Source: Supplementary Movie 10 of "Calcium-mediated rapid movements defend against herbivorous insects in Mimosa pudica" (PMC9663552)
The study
The authors image cytosolic calcium and record electrical signals in leaves of the sensitive plant, Mimosa pudica, after touch, wounding or insect feeding, and test what these signals and the leaf movements do, using drugs and gene editing.

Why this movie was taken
It is the control, without lanthanum, for a matching experiment on a leaf treated with 50 mM La3+, a calcium channel blocker. The leaf expresses the calcium sensor GCaMP6f (brighter when cytosolic calcium rises; shown in false colour). Left: fluorescence image of the leaf, lying upside down under a stereomicroscope, with two recording electrodes on the rachilla (the axis bearing the leaflets); a white arrow marks the leaflet wounded with scissors. The recording concerns the rachilla on the tip side of the wound. Right: graph against time after wounding, with calcium signal (ΔF/F0, red, left axis) and surface potential (mV, blue, right axis), each in a light and a dark shade for two positions; which shade is which position is not labelled. Images every 200 ms; printed clock 0.0 to 59.8 s. No scale bar.

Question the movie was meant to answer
After one leaflet is wounded, do calcium and surface potential change along the rachilla toward the tip, and if so where, when and how are the two related in time?

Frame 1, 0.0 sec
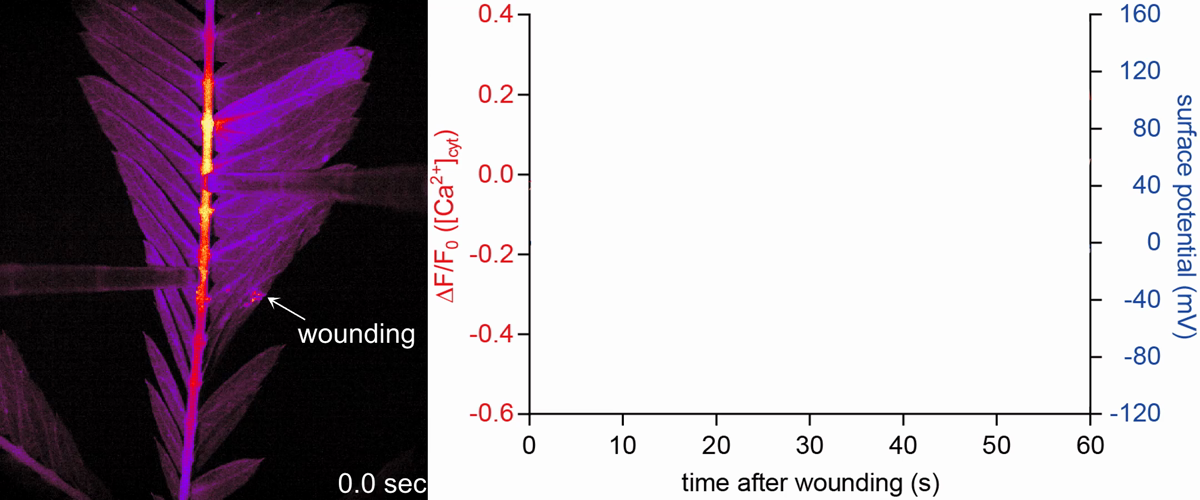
The Mimosa leaf is at the moment of injury: calcium may already be rising in cells at the cut, but no leaflet has visibly folded. Pairs of leaflets sit along the rachilla, each hinged by a tertiary pulvinus. In this species, long-distance signals are known to travel through the vascular tissue. When one reaches a pulvinus, its motor cells depolarise, lose ions and water, and shrink on one side, so the leaflet folds within about a second. The experiment asks whether a cytosolic calcium rise, reported by GCaMP6f, travels with the electrical change, using two electrodes touching the rachilla on the tip side of the wound, one nearer and one farther.

At the arrow, a few cells of the wounded leaflet shine above the surrounding blade, probably from calcium entering or being released in damaged cells. The leaflets are still spread, so their motor cells have probably kept their turgor. The rachilla is already bright, brightest around and beyond the farther electrode, but raw GCaMP6f signal also depends on tissue thickness and sensor expression; this uneven pattern, like the brighter leaflet and veins farther toward the tip, is not yet evidence of a calcium wave. The traces are empty, so change from this baseline will be the test.

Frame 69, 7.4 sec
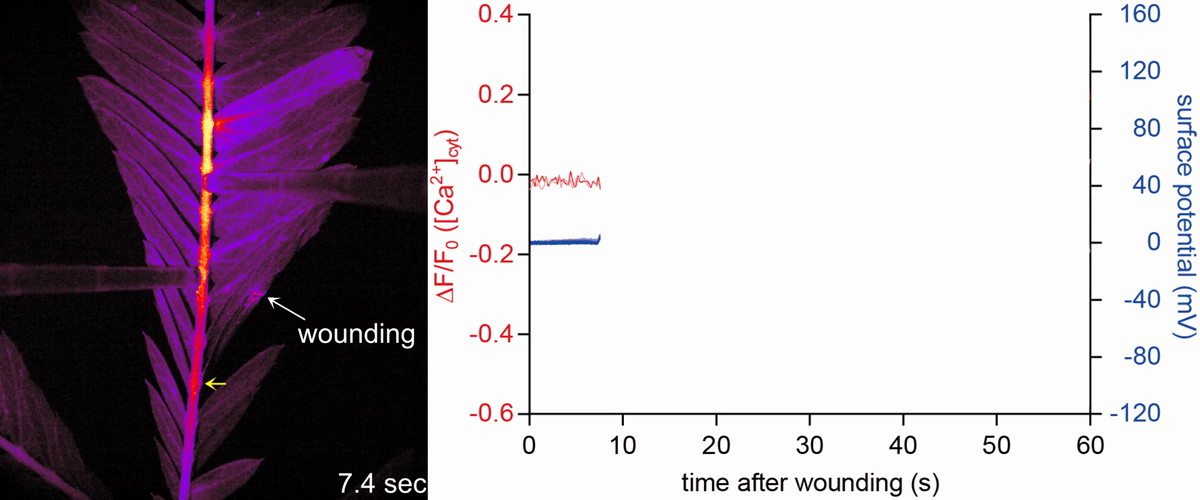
The wound signal probably spends most of these seconds crossing the injured leaflet and is only now entering the rachilla. That leaflet slants back from its cut tip to join the rachilla on the base side of both electrodes, where the authors' new yellow arrow appears. GCaMP6f there looks slightly brighter than before, consistent with cytosolic calcium starting to rise where the leaflet's vascular supply meets the axis. No calcium front is visible crossing the blade, so its route inside the leaflet is inferred. The bright cells at the cut persist, fading somewhat, so local damage alone did not trigger an immediate wave.

Surface potential stays near zero, then turns up by a few millivolts at the very end, while both calcium traces remain within their noise. This may be the first edge of an electrical signal, or passive spread from active tissue nearer the insertion; its small size does not show that voltage leads calcium. The leaflets remain open, so their pulvini have not visibly responded.

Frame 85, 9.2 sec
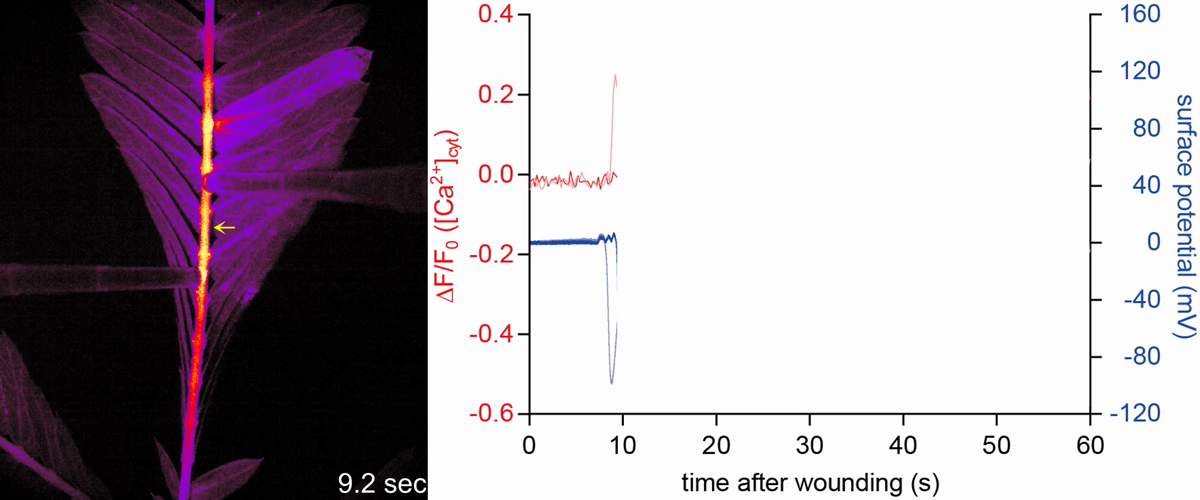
A calcium wave now runs along the rachilla in both directions, with an electrical signal in close step. GCaMP6f brightens from the wounded leaflet's insertion toward the tip, passing the nearer electrode at about 8.6 s and lying between the electrodes by 9.2 s. Its fairly steady pace fits a regenerated signal better than simple diffusion.

The lighter traces, probably from the nearer position, show surface potential dropping from about 8 s to nearly -100 mV, as expected when cells beneath depolarise, then starting to recover. Calcium follows a few tenths of a second later, to about 0.25, although sensor kinetics and the exact measuring sites could add to that lag. The darker calcium trace is still flat, so the farther site has not visibly responded. The small early upturn in both voltage traces was probably passive current ahead of the front.

Calcium also spreads toward the base, where leaflet pairs fold in sequence; leaflets around the nearer electrode begin closing too. Their pulvinar motor cells have probably lost turgor, while leaflets farther toward the tip remain open.

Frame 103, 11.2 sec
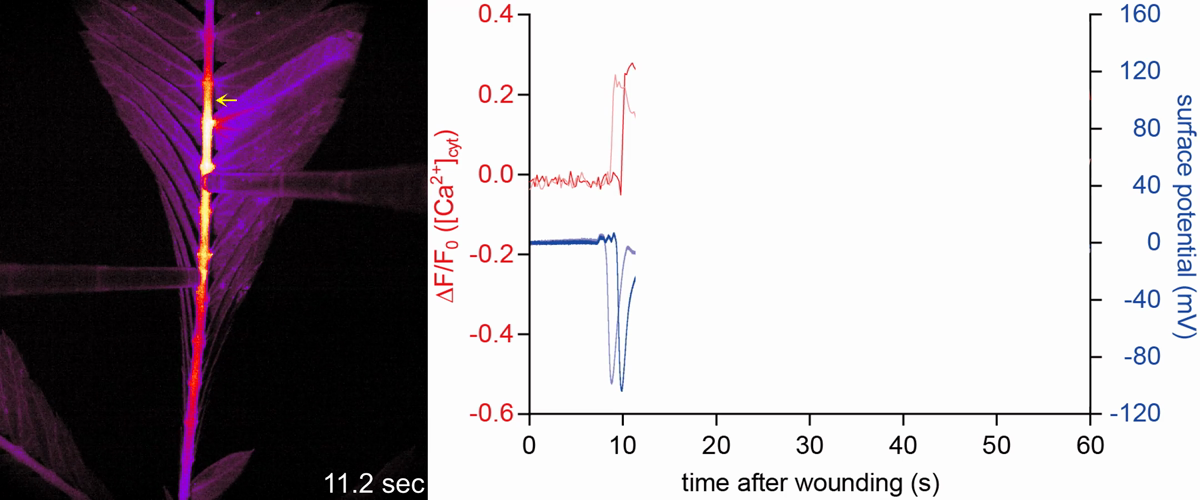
The wave reaches the farther electrode undiminished, as expected if tissue along the rachilla regenerates it. The darker surface potential plunges from about 9.3 s to just past -100 mV by 9.8 s, and the darker calcium trace then jumps to about 0.25 by 10.2 s. Both signals arrive roughly a second after the lighter pair, matching the visible front and supporting lighter as the nearer site. Voltage again leads by a few tenths of a second, but this order alone cannot show which drives which.

The cells repolarise faster than they clear calcium: at the nearer site potential is almost back to baseline while calcium remains near 0.15, probably because pumps restore it slowly and the sensor releases it slowly.

Beyond the farther electrode the rachilla brightens past the bright leaflet, but the front, followed by the authors' arrow, slows by about 40% after 10.2 s, qualifying my "steady pace"; thinner, younger vascular tissue may be one reason. Leaflets near this electrode now swing forward, so folding follows the wave tipward.

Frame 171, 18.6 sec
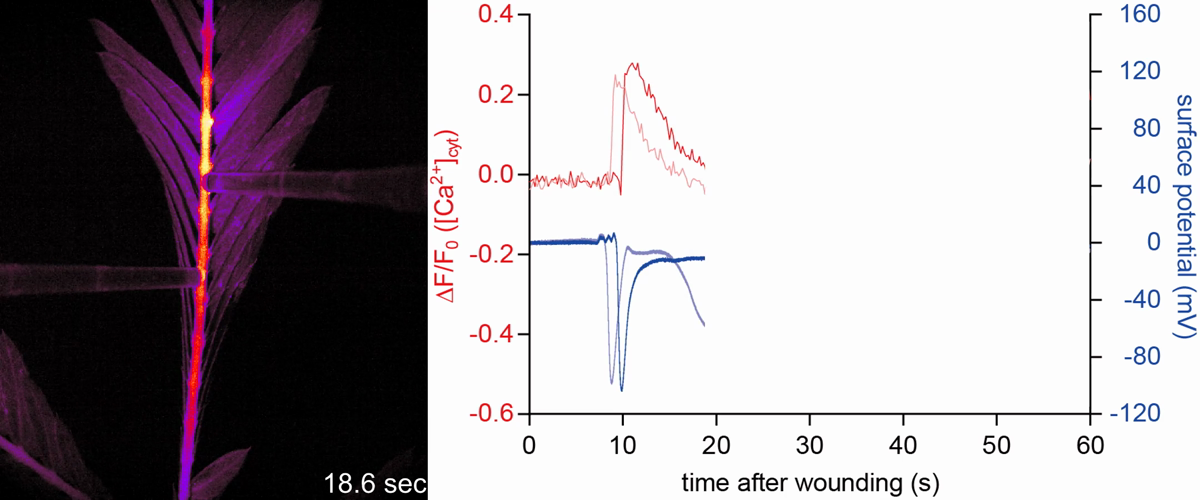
The fast calcium wave leaves the view past the tipward leaflets at about 13 s, and the cells behind it now clear their calcium. From the nearer electrode to the tip GCaMP6f fades; the lighter trace halves about 2.5 s after its peak and the darker about 4 s, the lighter back at baseline and the darker close to it. Leaflets around the electrodes have almost stopped moving by about 14 s and the most tipward settle by about 18 s; all then stay folded, so closure outlasts the calcium signal. Their motor cells probably need much longer to take ions and water back up.

The two electrodes now diverge. Potential at the farther site settles near -10 mV, whereas the nearer site holds a similar plateau until about 15 s, then sinks slowly to about -57 mV. A second, slower calcium rise is already under way on its wound side: between the injured leaflet's insertion and this electrode, GCaMP6f turns upward again from about 13 s close to the insertion and by about 16 s just short of the electrode. The lighter calcium trace, which fits tissue slightly tipward of the contact, has not risen yet. So the voltage fall probably belongs to a slow wound wave rather than to a drifting contact. Reduced proton pumping may help to sustain such a potential, since in Arabidopsis loss of the proton pump AHA1 prolongs it [PMC9828246].

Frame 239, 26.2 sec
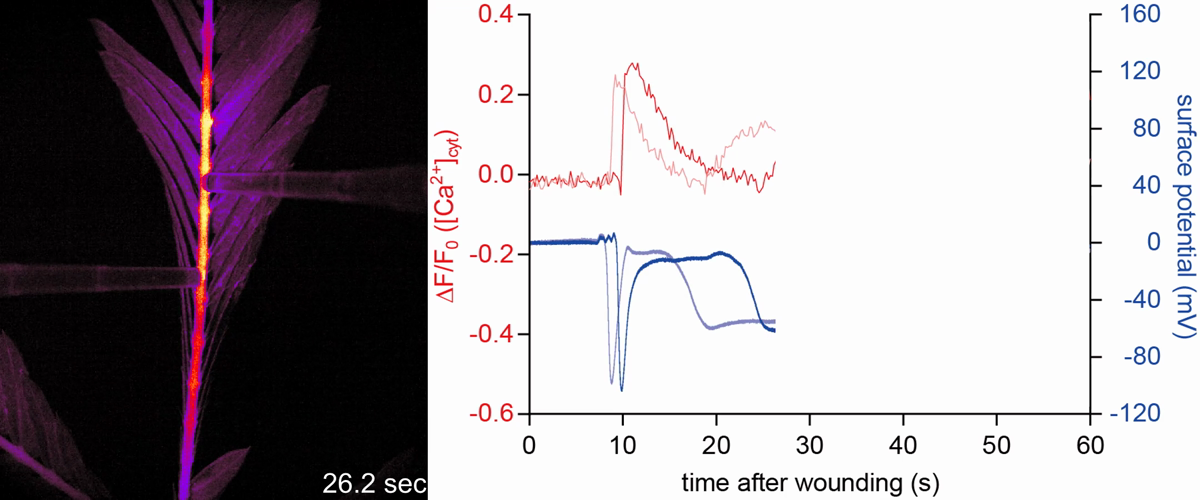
The slow wave now carries both voltage and calcium from the nearer electrode to the farther one. The farther site repeats the nearer one's fall: after a slight upturn, its potential drops from about 21 s to roughly -60 mV by 26 s, some 6 s behind, whereas the first spike took about 1 s to cover that distance. Cells at the nearer site hold near -55 mV instead of recovering. In Mimosa, cutting a leaf is known to give an action potential and then, after a delay, a variation potential [PMC10198565]; modelling favours chemicals carried by xylem flow as the trigger of such potentials over a pressure wave [PMC5601289].

Calcium follows the same path. GCaMP6f starts to brighten at the nearer electrode at about 17 s and the front reaches the farther one at about 25 to 26 s, five to six times slower than the fast front. The lighter calcium trace climbs gradually from about 19 s to about 0.12; because it fits tissue slightly tipward of the contact, it shows the rise later than the cells at the electrode. The darker trace only flicks upward at the end, still within its noise. The leaflets remain folded.

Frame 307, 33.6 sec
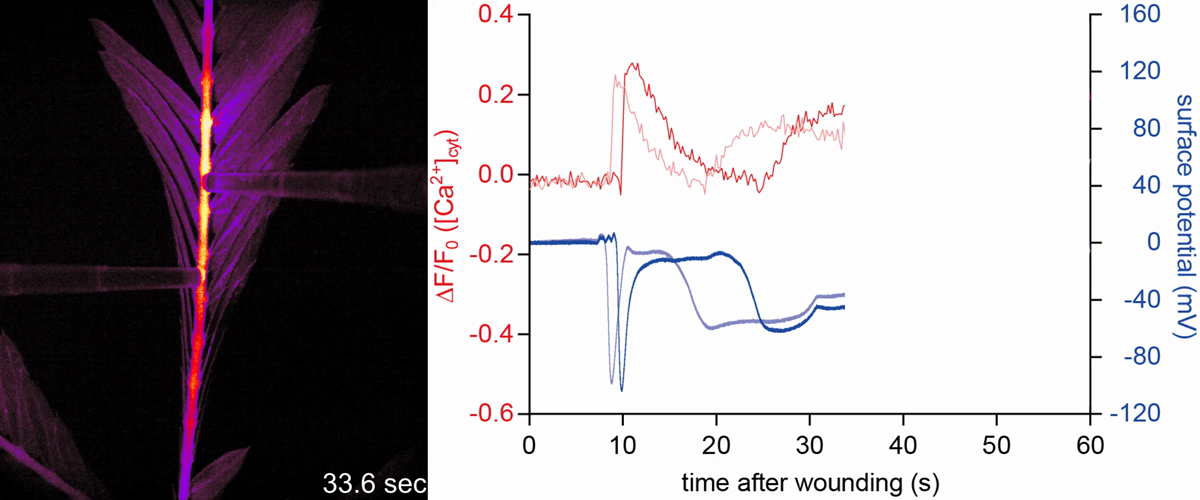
The slow wave now raises calcium at the farther site too, so its calcium and voltage changes travel together, as those of the fast wave did. The darker calcium trace climbs from about 25 s, as the potential there nears its trough, to roughly 0.16. This start comes about 6 s after the nearer site's, matching the voltage delay. GCaMP6f brightens at the farther electrode and then tipward, past the base of the bright leaflet, with the front slowing by about a third, as the fast one also slowed there.

Voltage still leads in the traces, but less clearly in the tissue: at each electrode GCaMP6f begins to turn upward around the middle of the local voltage fall, and cells on the wound side have risen before that. A surface electrode may pool voltage from those cells, so this order does not exclude calcium as a cause of the fall; it may equally follow it or share its stimulus. At the nearer site calcium stays near 0.1, suggesting sustained influx or slow clearance.

Both potentials then rise together from about 28 s and level off abruptly near 31 s, around -37 and -45 mV. Because neither site lags, a shared influence, such as the reference electrode or distant tissue activity, is more likely than local repolarisation. The leaflets remain folded.

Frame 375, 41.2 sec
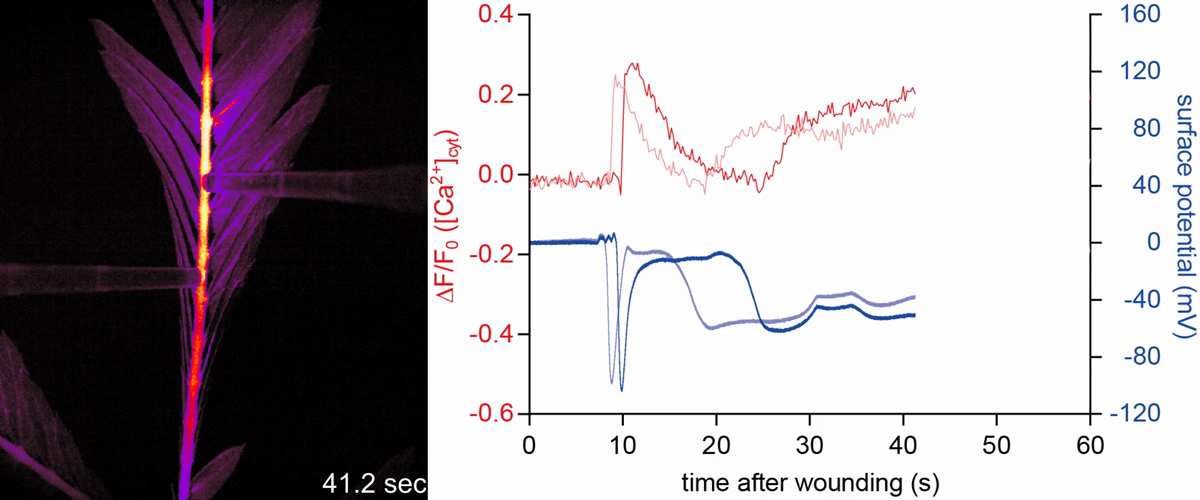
The cells along the rachilla keep accumulating cytosolic calcium instead of clearing it, unlike after the fast wave. The farther site climbs from about 0.16 to 0.2 and the nearer from 0.1 to about 0.15, so slow clearance alone no longer explains the nearer plateau; entry or release must still exceed removal.

The slow wave is still moving toward the tip, reaching the next leaflet pair beyond the bright leaflet at about 36 s. From about 34 s a narrow streak appears at the base of that bright, already folded leaflet and lengthens outward over several seconds, probably calcium rising along its pulvinus and midvein; a vein in the next leaflet toward the tip brightens faintly a few seconds later. The leaflets hold almost still meanwhile, as expected if the motor cells have already lost most of their turgor.

Both potentials dip together by about 8 mV from 34.6 s, then creep back to around -38 and -51 mV. The absence of lag supports a shared influence, and calcium rises straight through it, so these small shifts are not tracked by calcium. Both sites remain well below baseline.

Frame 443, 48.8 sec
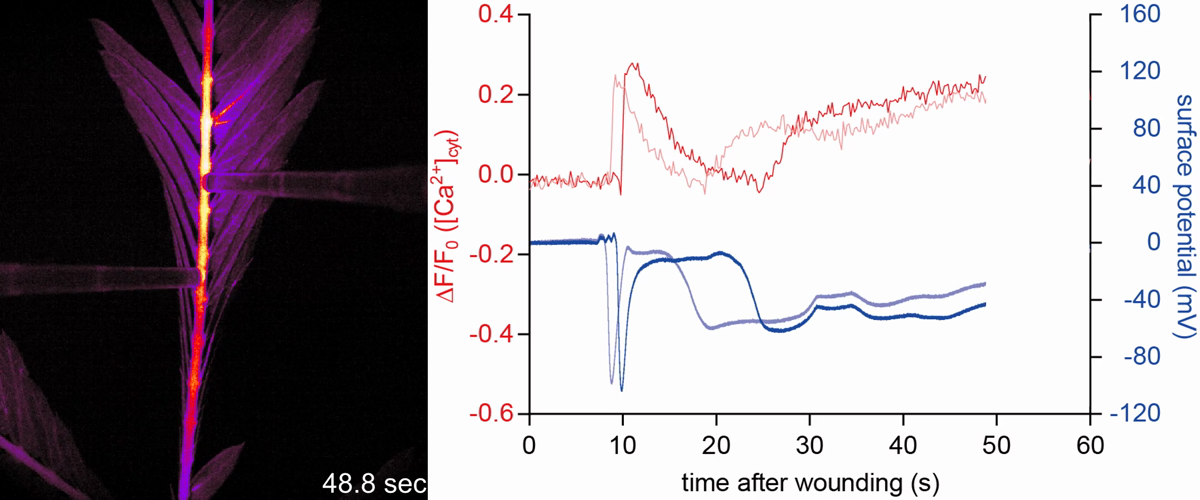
The rachilla cells keep raising cytosolic calcium about half a minute after the slow wave reached them, with no sign of clearance at either recording site. The farther site creeps from about 0.2 to 0.23 and the nearer from 0.15 to 0.19, approaching the fast wave's peaks, but by slow accumulation rather than a spike. Entry or release therefore still slightly outpaces pumping. In Arabidopsis, wound electrical signals help to activate the jasmonate defence pathway [PMC9828246], which this movie cannot test.

The already folded leaflets between the electrodes on the wounded side now close a little further: they start to creep and then move faster from about 44 s, far more slowly than in the first fold. Those on the other side barely move. Their pulvini may be losing more turgor during the slow response, though passive settling of overlapping leaflets is also possible. Tipward of the farther electrode, GCaMP6f strengthens in the folded leaflet's streak, and a short second streak at its base becomes clearer, probably calcium spreading into veins branching from the pulvinus.

From about 45 s both potentials rise in parallel by some 10 mV, to around -29 and -43 mV. They do so without lag and as the leaflets move, although the rachilla does not visibly shift, so a shared influence remains as plausible as local repolarisation. Calcium climbs through this as well, so its level is not simply following surface potential.

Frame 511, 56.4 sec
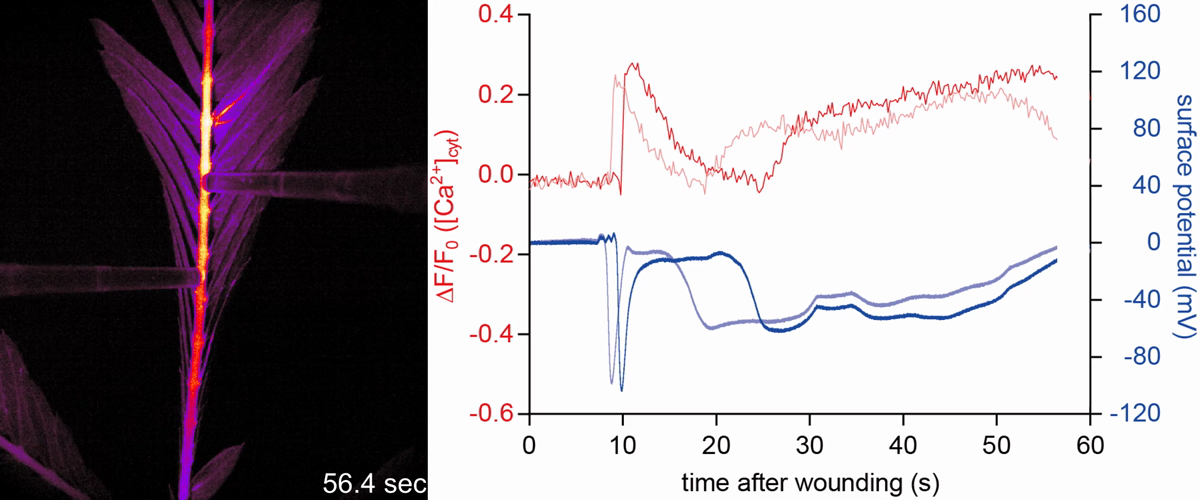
The cells at the nearer site now begin clearing their second calcium rise, ahead of those at the farther site. The lighter calcium trace levels off near 0.2 around 50 to 51 s and then falls to about 0.09, probably because pumping into the vacuole, ER and apoplast now exceeds entry or release. The farther site keeps climbing to about 0.26 and only flattens from about 54 s, consistent with the delay of several seconds in its rise. Between the electrodes the rachilla dims, whereas GCaMP6f stays strong tipward of the farther one, and the leaflet streaks there persist without clearly lengthening.

Both potentials climb almost to baseline, to about -3 and -12 mV, which fits repolarisation. Yet they share a small kink near 51 s and show no clear lag, so a common influence may still contribute. At the farther site voltage has largely recovered while calcium is near its maximum, so sustained calcium does not hold the surface potential down.

The wounded-side leaflets keep closing slowly throughout, so their pulvini may still be losing turgor while the rachilla repolarises.

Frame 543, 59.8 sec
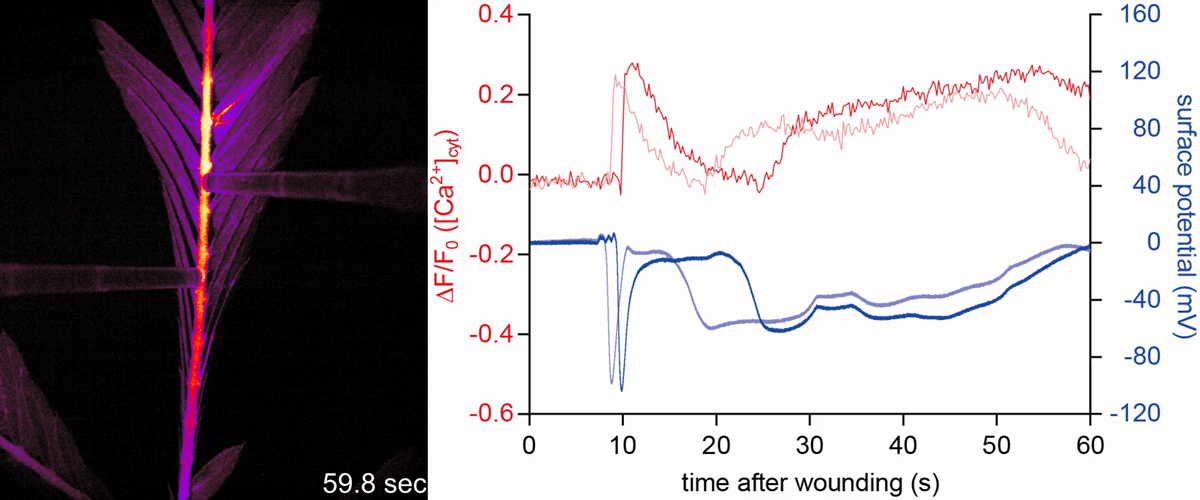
The slow response is now ending at both sites, again in order away from the wound. The nearer site has almost cleared its calcium, falling from about 0.09 to 0.02, while the farther site has only just begun, slipping from about 0.26 to 0.21. Its decline starts some 4 to 5 s later, somewhat less than the delay in its rise, so recovery as well as onset passes from one site to the other. It is not uniform along the axis: GCaMP6f stays bright well beyond the farther electrode and in the leaflet streaks, and a short stretch of rachilla on the base side of the nearer electrode brightens again, perhaps partly because the closing leaflets turn its surface.

Surface potential at the nearer site levels off just below zero around 57 to 58 s, whereas the farther site climbs until it meets it near -3 mV. That staggered finish favours local repolarisation more than my "no clear lag" allowed. The leaflets remain folded, those on the wounded side more tightly than after the fast wave.

Overall, wounding sent two coupled voltage and calcium waves tipward, fast then slow, with voltage leading in the traces at each site. Timing alone cannot show whether calcium is needed for either; the lanthanum experiment tests that.

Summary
In Mimosa, wound signals travel along the rachilla to the pulvini, whose motor cells are known to lose ions, water and turgor, folding the leaflets. Here the signal took about 7 to 8 s to leave the wounded leaflet. A fast wave then ran both ways: at the nearer electrode surface potential fell to about -100 mV from 8 s, and at the farther from 9.3 s. GCaMP6f rose to about 0.25 to 0.28 at each site a few tenths of a second later. Leaflets folded in sequence as the wave passed, and stayed folded. The wave left the view by 13 s, potential recovered within about 2 to 4 s, and calcium cleared over several more. A slow calcium and voltage wave followed from the same insertion, with calcium rising again near it from about 13 s. Potential fell from 15 s at the nearer site and 21 s at the farther, to about -60 mV, with the calcium traces rising from 19 and 25 s. Calcium kept accumulating for some 30 s, then declined from about 51 and 55 s, while both potentials returned almost to baseline. From about 44 s the folded leaflets on the wounded side slowly closed further.

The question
Yes. Calcium and surface potential both change along the rachilla toward the tip, at the nearer site first. In the fast wave (9.2 and 11.2 s frames), the sites are about 1 s apart and voltage leads the calcium traces by a few tenths of a second. In the slow wave (26.2 and 33.6 s), they are about 6 s apart and the calcium traces rise about 4 s after the voltage fall begins. By 48.8 to 59.8 s the two no longer match in time. The movie answers where and when clearly for this one leaf. The exact lead is not resolved: the calcium traces fit tissue slightly tipward of the contacts, and at the electrodes themselves calcium passes only about 0.2 s after mid-fall in the fast wave and turns upward near mid-fall in the slow one. Sensor kinetics, 200 ms sampling and the pooling of voltage by surface electrodes could account for much of this. The trace assignment rests on the visible front. This movie does not show which change causes which; in the matching lanthanum-treated leaf neither wave appears, in calcium or in voltage, which fits a need for calcium entry if the drug acts only on calcium channels.

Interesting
First, one wound sends two waves, the second about six times slower between the electrodes. The fast one resembles an action potential, the slow one a variation potential. Cutting Mimosa leaves is known to give that sequence [PMC10198565], and chemicals carried by xylem flow are a favoured trigger for the second [PMC5601289]. That the waves differ is fairly certain; the mechanism here is a guess. Cooling or killing a short stretch of rachilla should block the first, but perhaps not a xylem-borne second.

Second, calcium stays high at the farther site while potential recovers. Deeper cells may hold the calcium while surface potential reports others, or pumps may repolarise the membrane despite it. The mismatch is clear, its cause unknown. Intracellular electrodes with cell-resolved imaging could separate these.

Third, from about 34 s calcium spreads along the base of one already folded leaflet, and faintly in a vein of the next, and about ten seconds later leaflets on that side close further. The slow wave may enter leaflets as a defence signal, cause further turgor loss, or both; confidence is low, because the moving leaflets lie mostly baseward of the streak and may only be settling. Imaging single pulvini through the slow wave, and measuring jasmonate per leaflet in leaves with pulvini disabled, would test this.

